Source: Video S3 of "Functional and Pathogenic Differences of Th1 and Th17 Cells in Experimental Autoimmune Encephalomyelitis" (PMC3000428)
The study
The authors compare two types of mouse CD4+ helper T cell, Th1 and Th17, made in culture from 2D2 mice whose T cell receptor recognises the myelin protein MOG. They study them in a mouse model of autoimmune brain inflammation and in co-culture with cells that can present antigen.

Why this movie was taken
It belongs to the co-culture tests and is the MHC class II blocking antibody condition; a companion movie uses a control antibody. Primary mouse astrocytes expressing GFP (green) were irradiated, pre-treated with IFN-γ and TNF-α to raise MHC class II, and given MOG 35–55 peptide. No T cell label is described. Three panels, left to right: astrocytes only, + Th1 cells, + Th17 cells; all are labelled anti-MHC class II. Fluorescence time-lapse, 48 h co-culture, stated as one image every 30 min; the printed clock runs from 11 to 48 hrs over 38 frames, which suggests about 1 h per frame. No scale bar; matching stills in the paper are at 10×.

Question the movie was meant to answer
With MHC class II blocked, does the green astrocyte layer change over time with either T cell type compared with astrocytes alone, and if so, how and when?

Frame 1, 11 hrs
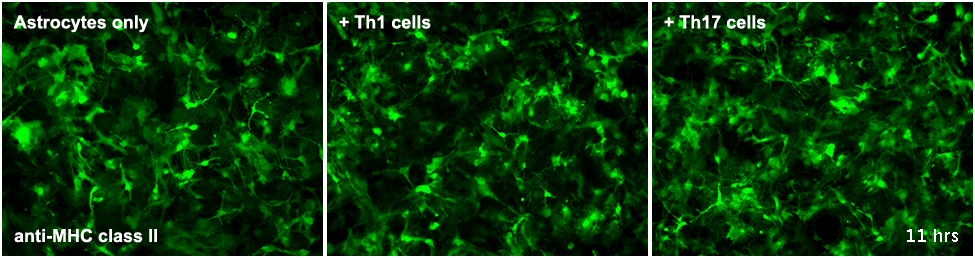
Three cultures of astrocytes are being tested as antigen-presenting cells for CD4+ T cells. Astrocytes normally carry little MHC class II; IFN-γ is known to induce it through the regulator CIITA, and TNF-α can enhance this. The MOG peptide can then sit in the class II groove, where the 2D2 receptor recognises it. Engaged Th1 or Th17 cells would release cytokines and might injure or reshape the astrocytes. Here the antibody should cover class II and prevent that recognition, so any change that still occurs in the T cell cultures but not in astrocytes alone would point to incomplete blocking or a class II-independent effect. Irradiation should limit astrocyte division, so new cells are unlikely to mask losses.

At 11 hours, all three layers are still extensive networks. Dim, spread astrocytes form a background beneath brighter cells with compact bodies and long, branched processes, as the close-up of the Th1 culture shows. The brightness differences probably reflect GFP level and cell thickness. Compact bright cells and dark gaps also occur without T cells, so neither indicates T cell attack. The T cells are unlabelled, so their contacts cannot be seen, and any response before 11 hours is missing.

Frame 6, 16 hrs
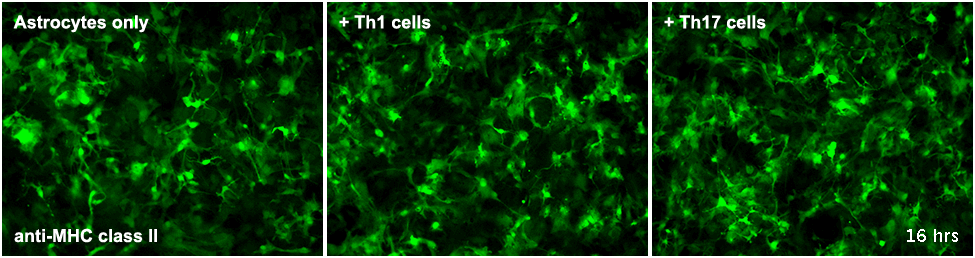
The astrocyte layers stay continuous through 16 hours, while a subset of bright, branched cells moves and reshapes within them. In the Th17 culture, a triangular cell holds its position and a fine upward process that runs to a small bright cell body. A bright cell near it seems to stretch out on its left, then appear beneath it and end as a star shape on its lower right, although hourly sampling cannot prove it is one cell. Such fast extension and retraction implies active cytoskeletal remodelling rather than cell death.

Bright cells also shift and rearrange their processes in astrocytes alone, so this motility does not require T cells. The mobile cells may not all be astrocytes: microglia can exceed 15% of conventional primary mouse astrocyte cultures (PMC3419615), and GFP-expressing ones would look like this, but no marker here settles it.

In both T cell cultures, the spread background cells and larger gaps largely persist, so there is no clear T cell-dependent loss so far. That does not yet show that the antibody works, because in the companion movie the Th1 and Th17 layers under control antibody are also intact at this hour.

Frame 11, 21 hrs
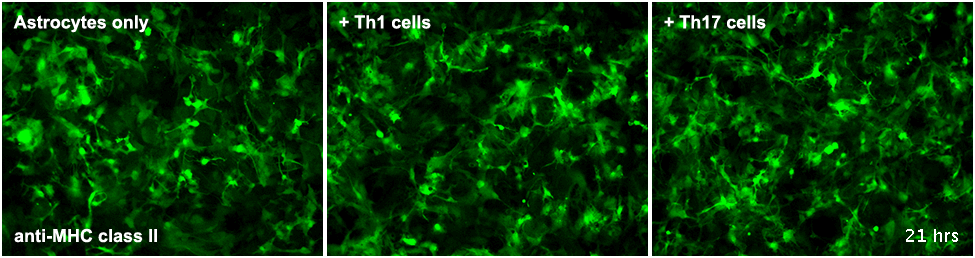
The astrocyte layer persists in all three cultures from 16 to 21 hours, while bright, branched cells keep remodelling within it. In the Th17 culture, the triangular cell stays anchored and extends a longer process down and to the left from about 18 hours. Its fine upward process stays faintly traceable toward the small bright cell body above, while a mobile branched neighbour repeatedly passes beside and over it.

Other branched cells around it change position and shape within an hour, some stretching into long spindles before becoming compact and branched again. The bright cluster there loosens, but the dim, spread cells beneath remain, so redistribution explains this better than killing. This contrast between settled and mobile cells fits astrocytes with some GFP-positive microglia, though astrocytes of differing motility are also possible.

In the Th1 culture, a thin patch beside a bright bundle of cells becomes a rounded dark gap about one spread cell wide between 18 and 21 hours. Small gaps also darken in the Th17 culture, and the covered area as a whole does not fall, so this probably reflects local rearrangement. Layers under control antibody are still intact at this hour too, so persistence here cannot yet be credited to class II blockade.

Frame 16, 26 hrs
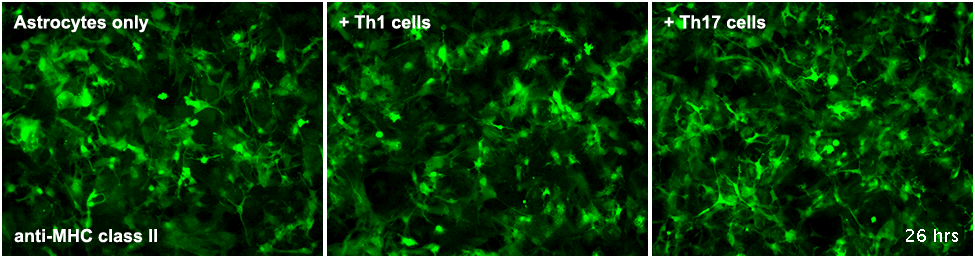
The astrocyte layer stays in place in all three cultures from 21 to 26 hours, while the mobile branched cells keep reshaping within it. In the Th17 culture, a branched cell stretches along the edge of a dark gap at 22 hours. What is probably the same cell is Y-shaped at 23, three-armed at 24, curled around a round dark space at 25 and compact with knob-tipped processes at 26. Its body stays within about its own width throughout, and hourly sampling leaves its identity uncertain. The spread cells around it barely move and the gap persists, so this looks like process remodelling on the spot rather than injury or long migration.

Such probing fits microglia, although neither the knobbed tips nor the curled shape proves contact with T cells or engulfment. A small round cell nearby stays intact throughout, and compact, rounded cells also appear without T cells, so rounding is not evidence of T cell killing.

In the Th1 culture, a second gap deepens at the lower left and the rounded gap beside the bright bundle stays open, but uncovered area rises only slightly and small gaps darken with Th17 cells too. The Th1 and Th17 layers under control antibody are also still intact at this hour, so the lack of wider loss does not yet test the blockade.

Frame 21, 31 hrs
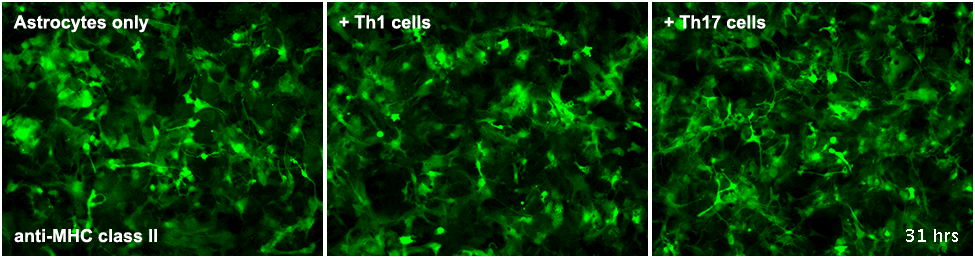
The astrocyte layer remains continuous in all three cultures through 31 hours, while mobile branched cells keep remodelling within it. In the Th17 culture, the triangular cell stays anchored and keeps its upward process, now thicker, reaching toward the small bright cell body. Beside it, what is probably one cell shortens from a spindle to a compact star by 28 hours, then extends processes that overlap the triangular cell at 30 and 31 hours. Overlap does not prove adhesion or signalling. At the dark gap's edge, other bright cells turn from spindle to lumpy to star-shaped, while the gap neither clearly widens nor closes.

In the Th1 culture, some branched cells form thin GFP-lined rings around small round dark spaces, single or in clusters, clearest at 28 to 31 hours. These could be phagocytic cups or large vacuoles; if they are cups, unlabelled T cells are one possible content, but nothing here identifies it. No comparable cluster stands out in astrocytes alone.

Astrocytes alone also develop a long, bright spindle by 30 to 31 hours, so spindle-to-star remodelling still needs no T cells. Neither Th1 nor Th17 cells have caused wide loss, but the Th1 layer under control antibody is also largely intact at this hour, so this still says little about blockade.

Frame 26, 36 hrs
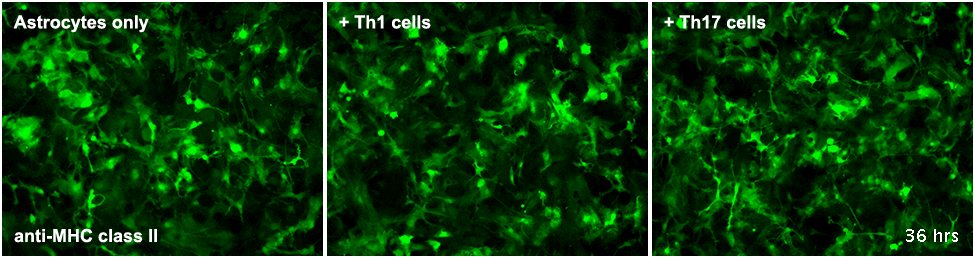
Bright, mobile cells keep remodelling in every culture, including the one without T cells, so their shape changes are not a T cell effect. In astrocytes alone, the long spindle noted at 31 hours draws in toward one end by 32 hours, becomes a short body with a trailing process at 33, and is no longer distinct as a spindle at 34. Nearby, what is probably a single cell branches at 32 hours, becomes compact at 33, thins and bends around a dim oval cell at 35, and is a thick spindle beside it at 36. A tailed round cell and a bright pair nearby barely move, suggesting active protrusion and retraction by one subset, still plausibly microglia. Hour-to-hour remodelling is greatest in the Th17 culture, though it has begun to slow both there and in astrocytes alone.

In the Th17 culture, bright branches on the left become sparser and rearrange, but the spread cells beneath persist, favouring redistribution over death. The Th1 layer stays continuous, and ring-bearing branched cells reach into its rounded gap.

By 36 hours the companion Th1 culture under control antibody already has a large, smooth-edged gap, so this is the first interval in which the intact Th1 layer here fits a protective or delaying effect of the antibody. With one field of each, chance differences in timing remain possible.

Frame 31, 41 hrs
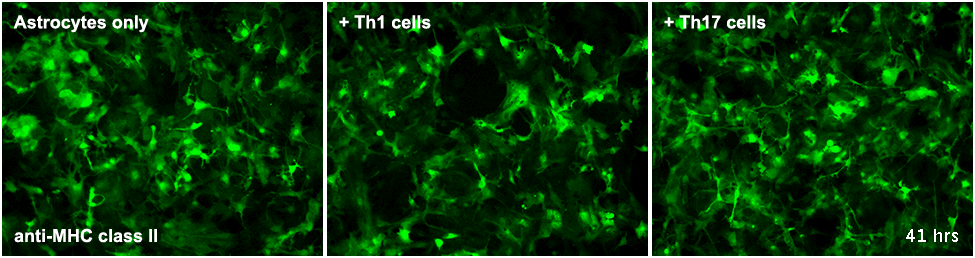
The astrocyte layer in the Th1 culture breaks open between 37 and 39 hours, the first sudden, expanding loss of cover in any of the three cultures. A small gap appears by 38 hours beneath a bright spread cell, in an area covered an hour earlier, and then stays about the same size. A much larger one opens by 39 hours where dim, thin cells had lain. A ragged remnant inside it is gone by 40 hours, and the gap then widens only slightly. Cover also thins along the sheet's right side and at the upper right, while the older rounded gap beside the bright bundle is being covered again, so loss and re-covering coexist.

Smooth, arched rims, strands stretched across the small gap and intact bordering cells suggest that a contractile sheet lost adhesion locally and recoiled. Death or detachment of a few thin cells could have started this.

Astrocytes alone and the Th17 culture show no comparable opening, and their bright cells now reshape more slowly. Under control antibody, the companion Th1 culture opened in the same way at about 34 hours and is more than half bare by 41. This opening therefore looks like the usual Th1 effect arriving about four to five hours later, not a chance tear. Residual recognition and a class II-independent Th1 effect both remain possible; the unlabelled T cells cannot separate them.

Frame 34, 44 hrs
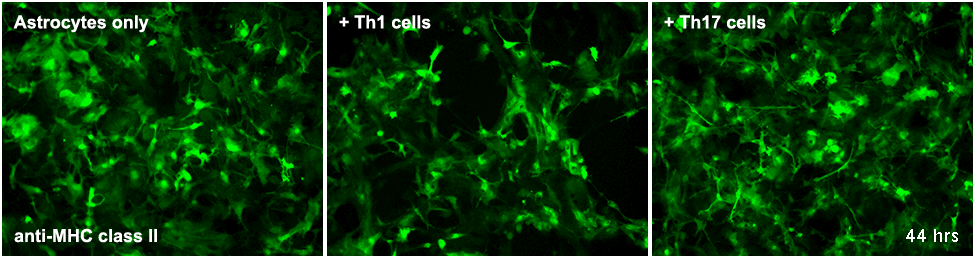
The astrocyte sheet in the Th1 culture is now failing in steps, each by abrupt retraction. Between 42 and 43 hours a second large gap opens along its right side, where a dark area between cells had already widened. Cells spread there at 42 hours become a dense, bright rim shifted toward the sheet's interior, leaving taut strands across or beside the gap. It then hardly changes by 44 hours. This looks like stored actomyosin tension releasing once adhesion failed: many border cells are displaced and bunched rather than destroyed. The older gap extends upward by 44 hours as its thinned arched rim gives way and a bright cell on its left border narrows; the small gap barely changes.

Astrocytes alone and the Th17 culture stay covered, and their bright branched cells reshape more slowly than at the start. Uncovered area in the Th1 field has risen from about a tenth before the first gap to more than a quarter, whereas under control antibody the Th1 field is about three-quarters bare at this hour. In other movies of the study, every astrocyte culture given Th1 cells also opens and those without T cells do not, which makes a local culture fault unlikely. Medium from Th1 cultures alone leaves the layer intact over 42 hours in one of them, so soluble factors alone look insufficient, although cytokines acting alongside the T cells are not excluded.

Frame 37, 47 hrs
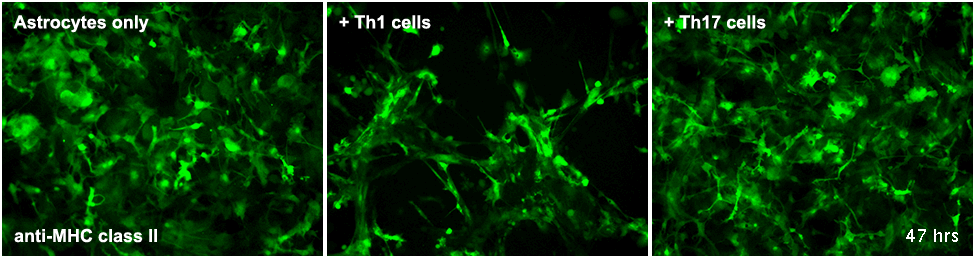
The astrocyte sheet in the Th1 culture is collapsing from a torn layer into cords. By 45 hours, spread cells at the upper right have drawn into narrow bundles, opening a third large gap. By 46 hours, the cover above the small arched gap has given way, joining this opening to the oldest gap and leaving isolated cells and thin strands between them; a cord of bundled cells still separates the gap on the right. The arch itself shortens and brightens, while its opening persists. A new hole appears below the centre by 46 hours, and between 46 and 47 the lower left opens widely beneath a taut band while cells on the left bunch into a thick cord. This is the fastest hour of loss, with nearly half the field now bare.

Stepwise recoil and bunching still suggest contractile tension outlasting adhesion. Compact round cells on the upper-right strands, dim round bodies at the cleared margins and a vesicle-like, beaded cluster in the remaining lower patch may be detaching or dying cells, though no death marker settles this.

Astrocytes alone and the Th17 culture remain continuous. Failure across most of the Th1 field follows the pattern under control antibody, where the Th1 layer is already almost gone at this hour. Incomplete or waning blockade and class II-independent Th1 effects remain unresolved.

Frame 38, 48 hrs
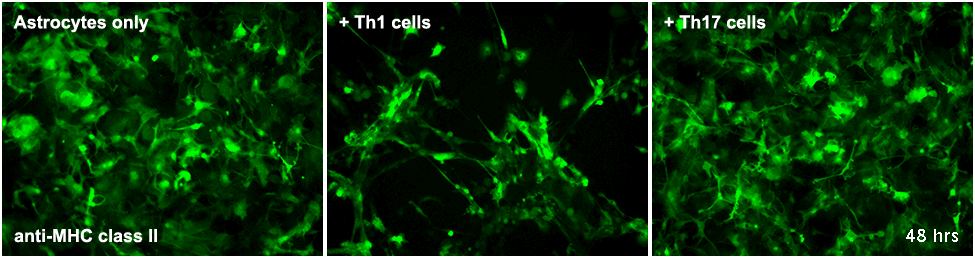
The remaining astrocytes in the Th1 culture are still thinning into cords, nearly as fast as in the hour before, and about half the field is now bare. The bridge of stretched cells between the central arch and the upper-right cord gives way, leaving one isolated cell and a faint strand and joining the right-hand gap to the upper one. Within the left cord, the dim cover between the arched rim and the strand above it gives way to dark space. On the taut band, a cell loses its thick descending process and becomes a compact, bright body, while the thin strand beside it holds. This fits continued contraction as attachments release.

Some cells may now be dying: one bright, knob-like cell dims into several small round bodies, and a cluster left of the cord looks more blebbed, although no death marker confirms this.

Astrocytes alone and the Th17 culture end continuous, with only branched cells remodelling. So under class II antibody, the layer survives Th17 cells but fails late with Th1 cells. The companion Th1 layer under control antibody ends with about four-fifths of its field dark, so the antibody is associated with a later and less complete loss, not with prevention. Incomplete or waning blockade and a class II-independent Th1 effect could each explain the remainder, and replicate fields are needed to show that the delay itself is real.

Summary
Cytokine-treated astrocytes can present MOG peptide on MHC class II to 2D2 T cells, and the antibody should block that recognition. From 11 to 36 hours all three astrocyte layers stay continuous, apart from small gaps that come and go. Bright branched cells move and remodel within them, including in astrocytes alone, so this motility does not require T cells; from about 31 hours it slows by roughly half in astrocytes alone and with Th17 cells.

The cultures then diverge. With Th1 cells, gaps open between 37 and 39 hours, a second large one between 42 and 43, and a third by 45. The lower left opens by 47, and cords and isolated cells remain at 48, when about half the field is bare. Taut strands and bunched border cells suggest that a contractile sheet lost adhesion and recoiled. Some late cells look blebbed, so death may contribute, but no death marker shows this. Astrocytes alone and the Th17 culture remain continuous to 48 hours. In the companion movie with control antibody, the Th1 layer fails in the same way from about 34 hours and more completely.

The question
Largely answered for this field. Under class II antibody, the layer with Th17 cells does not differ clearly from astrocytes alone: both remodel but stay continuous to 48 hours. The layer with Th1 cells stays continuous like them through 36 hours, opens between 37 and 39, and has roughly half its field dark by 48, up from about a tenth. Under control antibody the Th1 layer opens about four to five hours earlier and ends about four-fifths dark, up from about a fifth. The antibody is therefore associated with delay and partial protection, not prevention. Before about 34 hours the intact layer says nothing about blockade, because the control layer is intact too. Th1 cultures in the study's other movies begin to open as early as about 18 to 23 hours, so timing varies between cultures and a delay of a few hours in one field could be chance. The T cells are unlabelled, blockade is not measured, and events before 11 hours are missing.

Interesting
1. The Th1 layer fails by abrupt local retraction, with intact cells pulled into rims and cords. Lost adhesion under actomyosin tension could precede most death; I am moderately confident. In another movie of the study, layers given Th1 cells still open into the same cords with a pan-caspase inhibitor, which fits, although that movie has no untreated Th1 panel beside it. Image focal adhesions and a death dye together, and test whether blebbistatin prevents the gaps.

2. The Th1 culture holds until about 37 hours, then collapses within roughly ten hours. Repeated failure in the study's other Th1 cultures, and none in their astrocyte-only panels, makes a chance tear unlikely. Th1 culture supernatant leaves the layer intact and anti-IFN-γ does not save it in the other movies, so a soluble factor acting alone, or IFN-γ as the sole cause, is disfavoured. Waning or incomplete blockade and a T cell-dependent, class II-independent effect remain; confidence in either is low. Replicate fields, antibody replenishment, peptide omission and class II-deficient astrocytes would separate them.

3. A mobile, branched subset repeatedly changes between spindle and star shapes above settled spread cells in all cultures, and in the Th1 culture some form rings around small dark round spaces. These could be GFP-positive microglia with phagocytic cups or vacuoles; microglia also present antigen and can exceed 15% of such cultures (PMC3419615), which would complicate attribution to astrocytes. I am confident of the motility but less sure of identity or ring contents; labelled T cells, Iba1 and GFAP staining after imaging, and microglial depletion would test it.

